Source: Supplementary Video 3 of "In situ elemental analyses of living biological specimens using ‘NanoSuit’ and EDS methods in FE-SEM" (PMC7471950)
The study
The authors work on preparing living, wet specimens (Drosophila larvae and Aloe leaf slices) for scanning electron microscopy and X-ray elemental analysis, using electron beam or plasma irradiation of the natural substances on their surface instead of chemical fixation. In a side experiment they test these substances alone, on glass.

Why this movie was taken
It is the condition without plasma irradiation. Extracellular substance (ECS) comes from wild-type (Oregon R) third-instar Drosophila melanogaster larvae: 10 washed living larvae were put on a glass slide and left traces of ECS where they crawled. This ECS was not irradiated, is described as semi-dried, and is shown in an aqueous solution. A companion movie shows plasma-irradiated ECS (10 min). No larva is the subject here, only the collected material. Single view, apparently ordinary light imaging; no stain or fluorescent marker is mentioned. The scale, frame interval and moment of adding liquid are not stated, and no clock is visible in the two frames checked.

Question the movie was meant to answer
How does ECS that has not been plasma-irradiated behave in water?

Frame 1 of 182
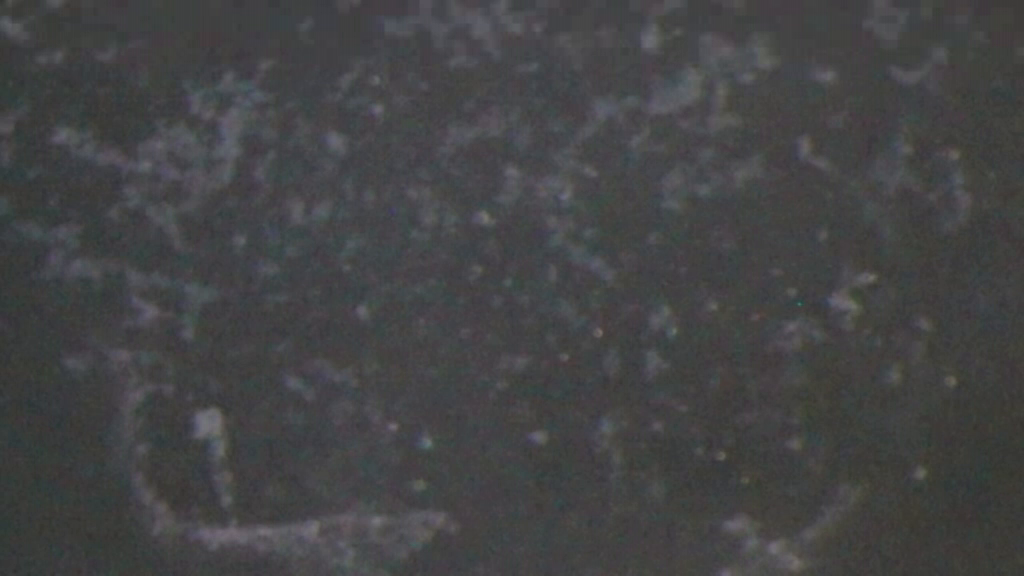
The material here is the larva's extracellular substance (ECS), the thin wet film that coats the cuticle, left on glass as third-instar larvae crawled. No living cells are the subject. Its composition is not shown; such a coating is probably a mix of secreted proteins, glycans and some lipid, perhaps with traces of saliva, gut fluid or food. On a living larva it forms a continuous layer over the cuticle, and NanoSuit work shows that electron beam or plasma irradiation turns this kind of film into a thin membrane that holds water in under vacuum, probably by cross-linking its molecules. This sample missed that step, so its molecules should be held together mainly by drying and weak non-covalent bonds. The test is whether water can pull them apart: the deposit could dissolve, swell, lift off or stay put.

At this moment the ECS lies as a broken deposit rather than a uniform sheet. It scatters light as scattered flecks and branching clumps, with a more continuous curved band along one edge, where material probably gathered as the film's margin dried. Nothing resembles a coherent free membrane. One frame cannot show whether water has already reached it, or whether the patches are attached or floating.

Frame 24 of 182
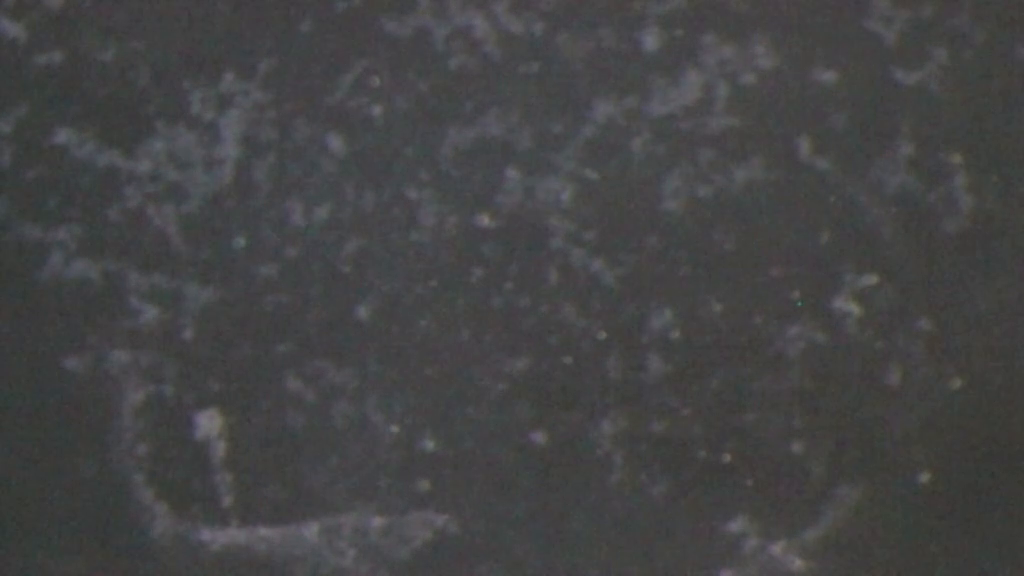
The ECS deposit already separates into anchored and mobile material. The curved marginal band, the strand beside it and the main branching clumps keep their place and outlines, with no clear swelling, thinning or tearing, so they behave as material stuck to the glass, probably by drying and weak adhesion. This partly answers the earlier question about attachment. The slightly softer look of some fine flecks is within frame-to-frame noise, so it is not evidence of dissolving.

The bright grains of the sparse region swing together: first toward the side where the branching clumps lie, then back past their starting points, a total sweep of up to about one grain width, with little net movement away from the band. The compact bent clump at the far side swings about half as far, so mobility is not limited to single grains, while some specks among them do not move. Shared timing across widely separated pieces, against fixed neighbours, points to a liquid layer moving back and forth over the slide. Light bent by a trembling liquid surface could look similar, and whether liquid also covers the fixed patches is not shown.

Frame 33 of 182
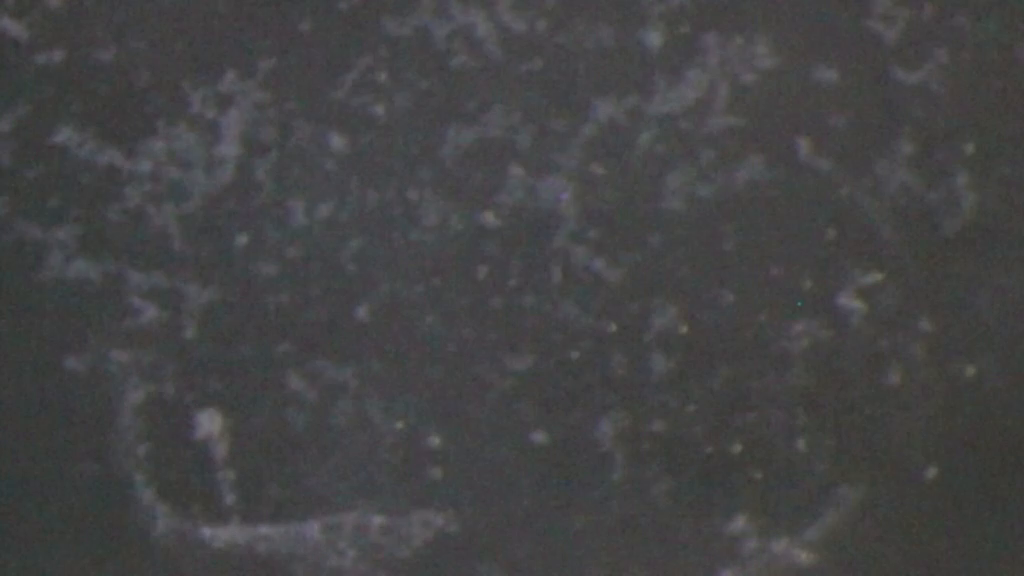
A pulse of liquid now pushes the mobile part of the ECS deposit outward. After lying almost still for about half of the interval, bright grains shift together in the last few frames, away from the curved band and back toward the branching clumps, undoing the crosswise swing of the last note. Most of the clearer steps are half to one grain width, and they are unequal. The bent clump at the far side goes with them by nearly half a grain width in each direction, so a larger patch is also loose or flexible. The curved band, its strand, the main branching clumps and some single specks do not follow, so a moving slide or camera cannot explain the shift.

Flow through a thin liquid layer is the likeliest driver, with unequal steps reflecting different depths or partial attachment. A disturbed liquid surface carrying debris remains possible for the grains, which cannot be confirmed as ECS. Liquid is evidently present around the mobile pieces, though not necessarily over every patch. The anchored deposit shows no clear dissolving, swelling or lifting.

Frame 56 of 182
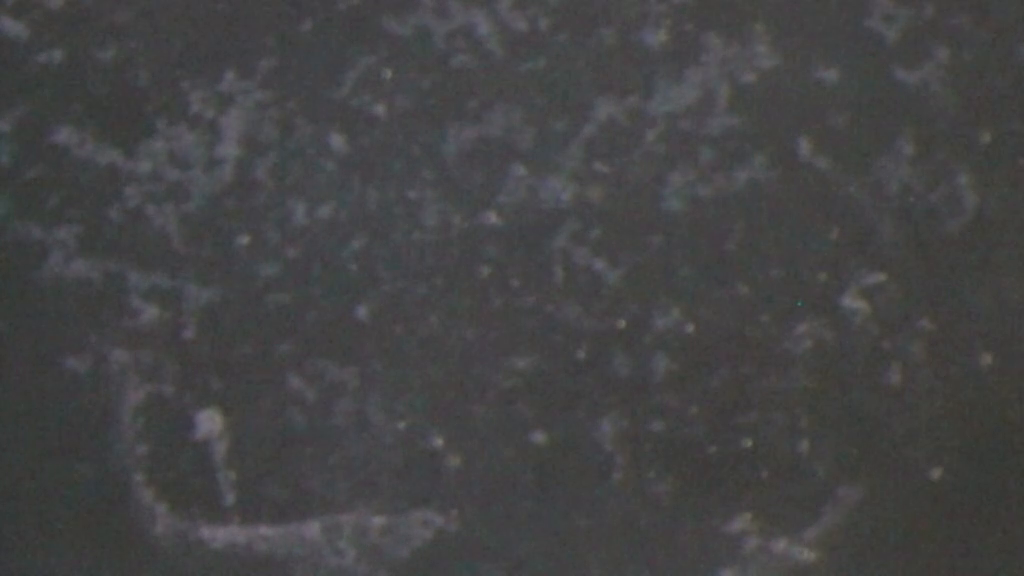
The liquid carries the loose grains farther from the curved band. Most of the shift comes in the first third of the interval, also toward the branching clumps, followed by small back-and-forth movements and a further outward step at the end. The steps are very unequal: about half a grain width for some grains, one and a half for another in the sparse centre, and about two for a pale grain close to the band. Their shared direction points to weak flow in a thin layer rather than Brownian motion, which would scatter them randomly, and their spread suggests that they sit at different heights or are partly attached.

Softer ECS responds too. The bent clump at the far side creeps outward by about a third of a grain width, and an arm of the clump nearest to it along the lower margin has swung outward while the rest of that clump stays put, like a flexible strand held at its base. Because displacement continues, the flow is more than a single brief pulse.

The main branching clumps, curved band and strand show no clear swelling, lifting or loss. If water covers them, their adhesion resists this gentle flow even without plasma treatment.

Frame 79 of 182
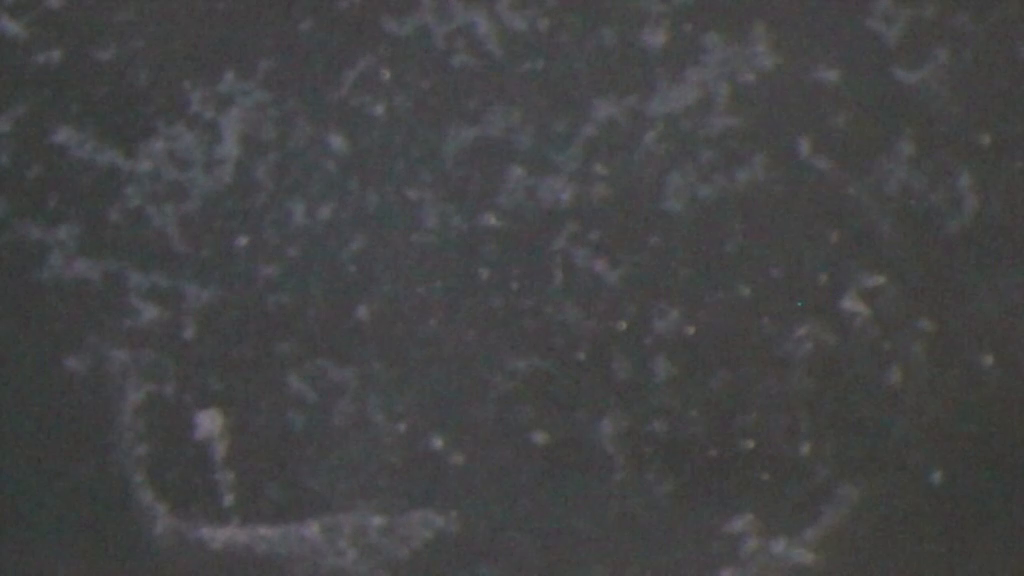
The liquid now mostly rocks, so the weak flow that carried material away from the curved band has nearly stalled. Grains drift toward the branching clumps early in the interval, then come back by more than half a grain width, most ending slightly beyond where they began. Along the outward axis they only move to and fro, although the pale grain near the band still gains about half a grain width. The bent clump at the far side rocks in step with a smaller swing, while nearby fixed patches stay still. A shared reversal like this fits liquid moving gently back and forth better than steady flow or Brownian motion; a rippling surface bending the light is a weaker fit, because adjacent fixed patches are not displaced with the grains.

The main branching clumps, band and strand keep their outlines; slight softening of fine edges is within the noise. No grain is seen breaking away from a patch, so this interval gives no sign that the untreated ECS is shedding material. The disturbance is so weak that it tests adhesion only lightly.

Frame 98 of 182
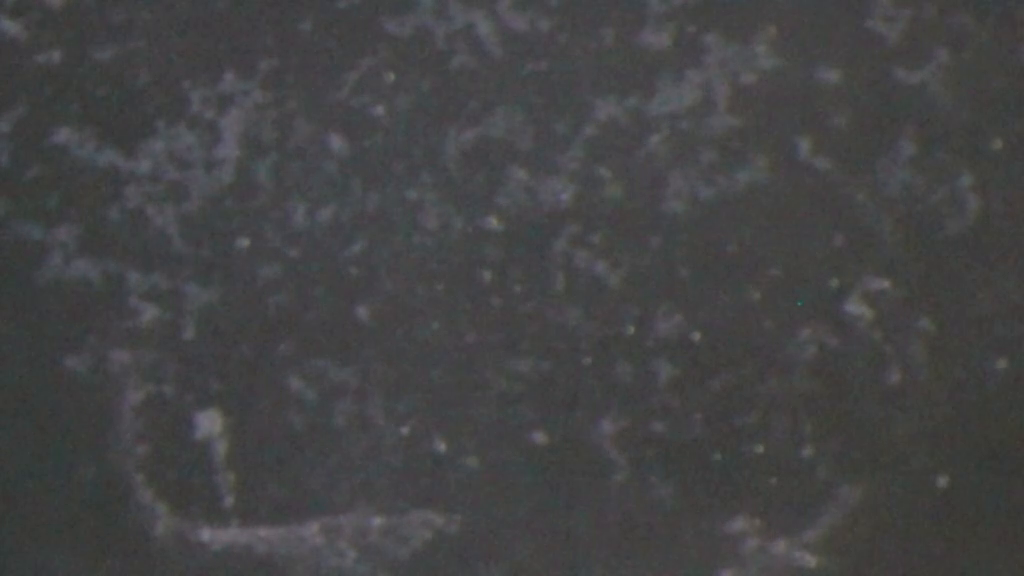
The weak flow carrying the loose grains has resumed, so the lull in the last note was a pause rather than an end. Many bright grains move farther from the curved band, mostly early in the interval, then shift away from the branching clumps near its end; the earlier drifts tended toward them. Grains far from the band generally move more than those near it, though one beside the band travels farther than most. A slow, direction-changing current in a thin liquid layer fits this, perhaps driven by evaporation or uneven spreading. Floating debris remains possible for single grains.

At least one bright speck stays fixed while grains around it move, so not every compact particle is loose. Conversely, the bent clump at the far side moves outward by about a third of a grain width and its two lobes are changing their angle to each other, so it is a soft or jointed aggregate that yields to flow. The band, strand and main branching clumps still hold their outlines, with no visible shedding or dissolution. Untreated ECS thus ranges from firmly attached to deformable under the same gentle disturbance.

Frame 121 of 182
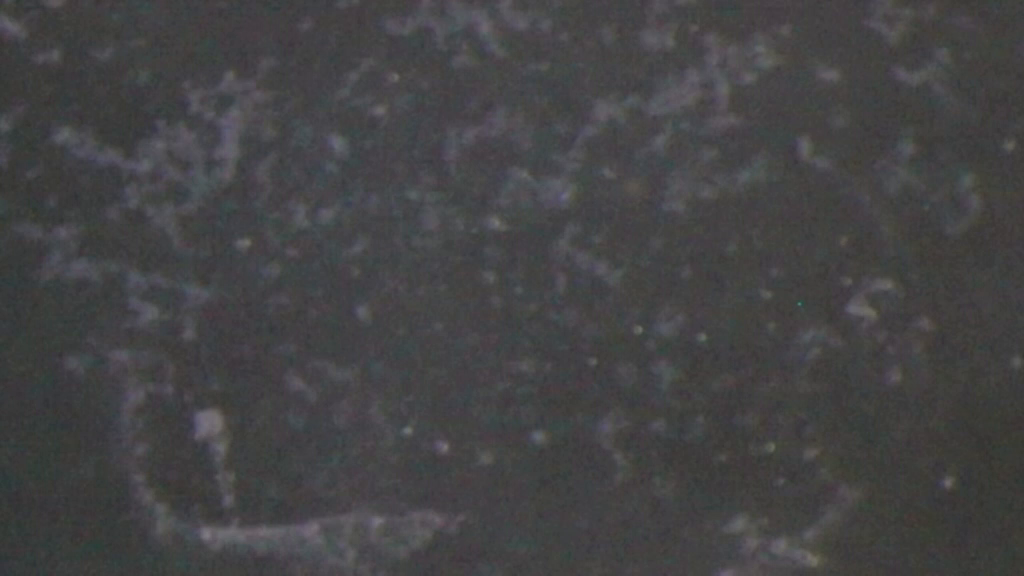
Liquid flow again carries material away from the curved band. In the sparse centre, grains barely move at first, drift steadily through the middle of the interval, then stall, with a slight return. A rise and fall along the way leaves little net crosswise change. The same swing has come back about every 25 frames through the last several intervals, so slow outward transport runs beneath a fairly regular rocking of the liquid; what drives either is not visible.

Distance from the band does not set the step size: a faint grain near it travels about as far as grains at the opposite margin, its brighter neighbours move only a little, and a bright speck nearby stays fixed. Grains at different heights in a sheared liquid layer, with some stuck to the glass, would probably give this mixture, though floating debris is not excluded. The bent clump at the far side moves out by roughly a third of a grain width in time with the grains. The band, strand and main branching clumps show no clear swelling or shedding, so most of the larger untreated ECS shows no visible dispersal under this flow.

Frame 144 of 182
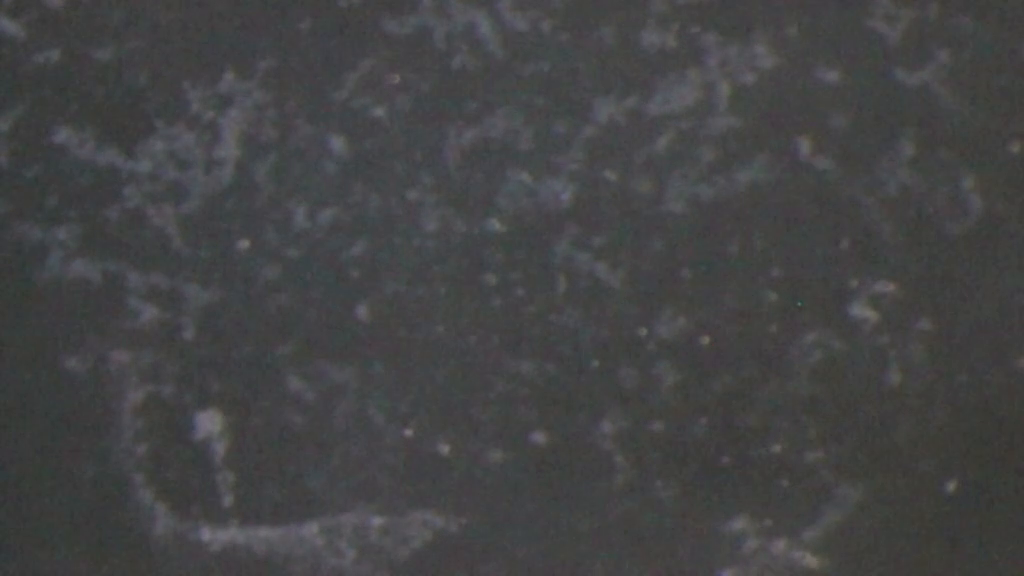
The liquid pushes outward and then partly flows back, so this interval joins the drift and the rocking described earlier into one slow surge. Grains across the sparse region move away from the curved band for roughly the first three-fifths of the interval, by up to one grain width, then return together. Some keep about half of their outward shift and others end near their start; many also settle slightly farther from the branching clumps. The bent clump at the far side surges with them over about a third of a grain width, while fixed patches close by do not, which rules out movement of the slide.

This shared reversal favours a liquid layer sloshing gently with a weak net drift over purely one-way flow. The bright grains near the band also go out and come back, but over a shorter distance, so they end almost where they began. They may be partly attached or lie in slower liquid.

The band, strand and main branching clumps still grip the glass, with no clear swelling, fragmentation or loss. Untreated ECS in those patches thus withstands repeated weak reversals as well as outward drift.

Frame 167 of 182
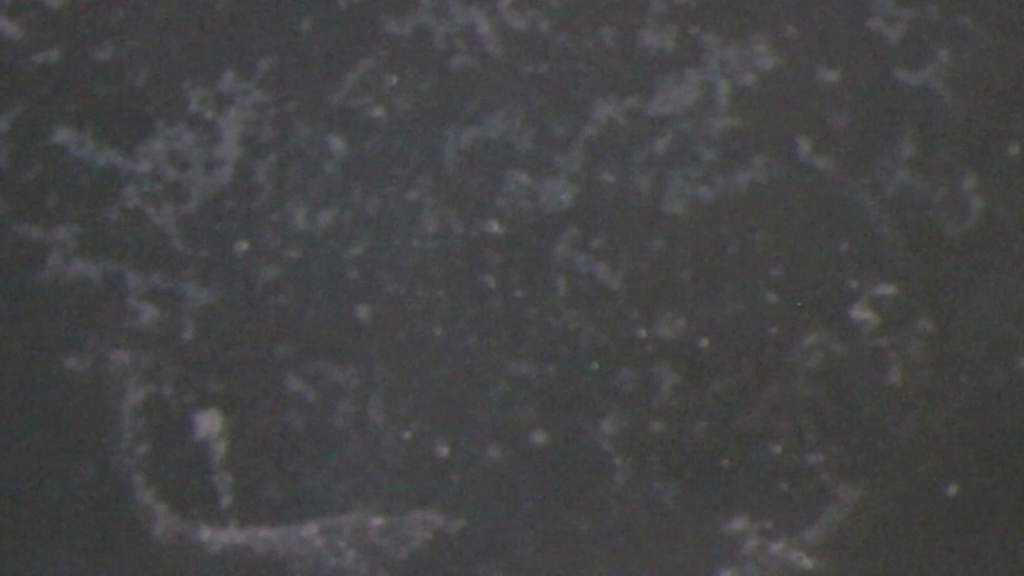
The loose grains make no lasting progress away from the curved band. They creep outward over most of the interval, by up to nearly one grain width in the sparse centre, then slip back within a few frames near its end and finish close to where they began. They also settle a little farther from the branching clumps. The return is shared by grains at the far side, in the centre and near the band, and the bent clump at the far side makes the same excursion at reduced size, while compact patches nearby stay fixed. The liquid is therefore rocking rather than carrying material away.

Free grains in still liquid would stay where the outward push left them, so the return needs either liquid flowing back or a weak elastic tether; the movement alone does not tell these apart. The band, strand and main branching clumps keep their outlines, and no grain visibly leaves them. This adds only weak support for their adhesion. It does not show insolubility, because neither full wetting nor the exposure time is known.

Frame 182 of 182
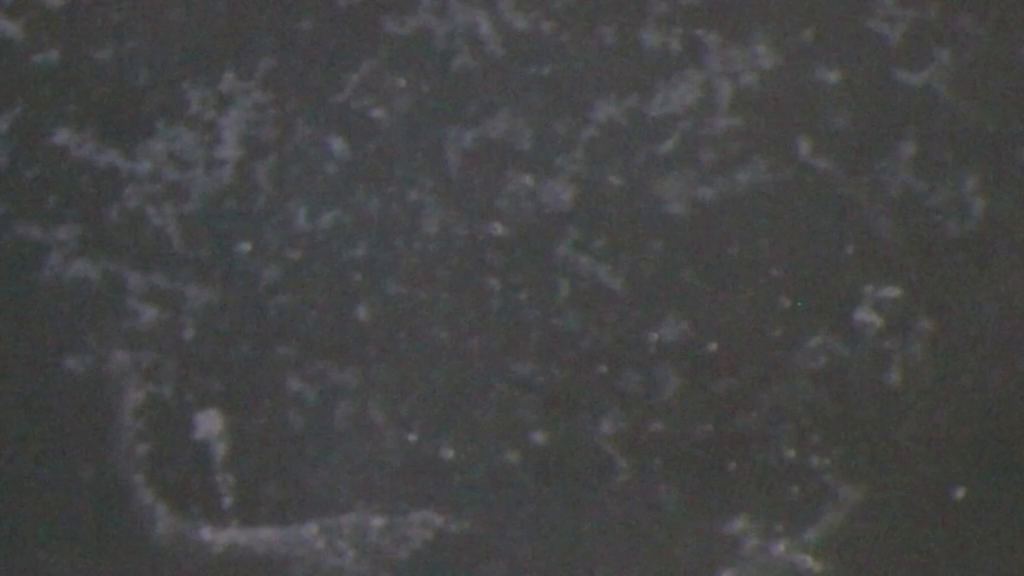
The weak flow has restarted, so the near-zero net drift in the last note was another pause. Loose grains barely move at first, then shift away from the curved band in a burst past mid-interval before slowing, with a slight settling away from the branching clumps. Most of the clearer ones advance by half to one and a quarter grain widths. The pale grain that has travelled from beside the band goes farthest, its bright neighbours about half a grain width, and a compact bright speck near them stays fixed. Shared direction with such unequal steps again fits sheared liquid with some material stuck to the glass.

The bent clump at the far side moves out by about half a grain width, its lobes now set at a different angle from the start. The band, strand and main branching clumps keep their outlines to the end, with no visible swelling, lifting or shedding. Over this movie, untreated ECS behaves as a patchy residue, part adherent and part soft or mobile, not as a coherent free membrane. The grains could be ECS loosened before the movie began, or debris. Because full wetting and exposure time are unknown, this does not show water resistance.

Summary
ECS is the wet coating of the larval cuticle. Without irradiation it is probably held together by drying and weak bonds. On glass it forms patches, a curved marginal band and scattered grains, and no coherent membrane is visible at frame 1. Frame numbers are the only times available.

Many grains swing together across the field before frame 24, without net outward travel, and from about frame 30 they drift away from the band. By frame 182 the pale grain that began beside the band has gone nine to ten grain widths, central and far-side grains about four to six, and bright grains near the band about two. Drift comes in steps with pauses and reversals, and a rocking recurs about every 25 frames. Mobile pieces rock nearly in unison at different sizes, while fixed specks do not move at all. Slow, uneven, oscillating flow in a liquid layer is the likeliest driver.

The band, its strand and the main branching clumps near it stay anchored, with no more than slight movement at the band's lower margin. The bent clump at the far side rocks and drifts with the grains by more than two grain widths and changes shape, and an arm of a neighbouring clump swings outward between frames 29 and 56. The residue therefore ranges from firmly attached to mobile, without visible wholesale dissolution.

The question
The movie answers partly. Frames 1, 33, 98, 144 and 182 show untreated ECS as separate patches and grains. Many grains drift, at least one far clump shifts and deforms, and much of the deposit stays stuck. It does not behave as one sheet that lifts or moves together, which fits a weakly bonded material that is partly mobile in liquid.

The authors' legend calls this untreated material water-soluble. Dissolution is not visible here: the light scattered by patches that can be followed, fixed or mobile, ends on average within a few percent of its early level. Soluble molecules could have left before the movie or without changing the scattered light, and the moment of wetting is unknown. Moving grains could be debris.

In the companion movie of plasma-irradiated ECS, a fine instrument gathers and folds the material into a wrinkled, continuous sheet, and it still hangs as a folded sheet after the pull. No such sheet appears here. That contrast fits cross-linking, which plasma is reported to produce in ECS-mimicking films, making them insoluble in water [PMC3827240]. But the untreated deposit was not pulled in this movie, so the mechanical tests are not matched.

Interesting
1. Mobile pieces keep nearly the same rhythm but swing by different amounts, and one grain near the band travels farthest while its neighbours move little (frames 1–182). This could reflect different heights in sheared liquid, or a soft, invisible ECS layer of uneven stiffness. I am confident of the pattern but not of its cause. Tracer beads tracked at several depths, with and without ECS, would separate these.

2. The far clump moves less than nearby grains and changes shape (frames 1, 98, 182), and the arm of its neighbour rocks with the flow while its base stays put. These may be soft, partly attached aggregates that bend or swell. I am fairly sure of the change and unsure of the mechanism. Controlled flow that is then stopped would help: elastic recoil, lasting deformation and continued swelling in still water would look different.

3. A compact speck stays fixed while grains around it drift (frames 1–182). Adhesion may vary with local composition or drying, but the speck could also be a flaw in the glass. The immobility is clear, its meaning speculative. Imaging the glass before deposition, then staining for protein, glycans and lipid, would test this.

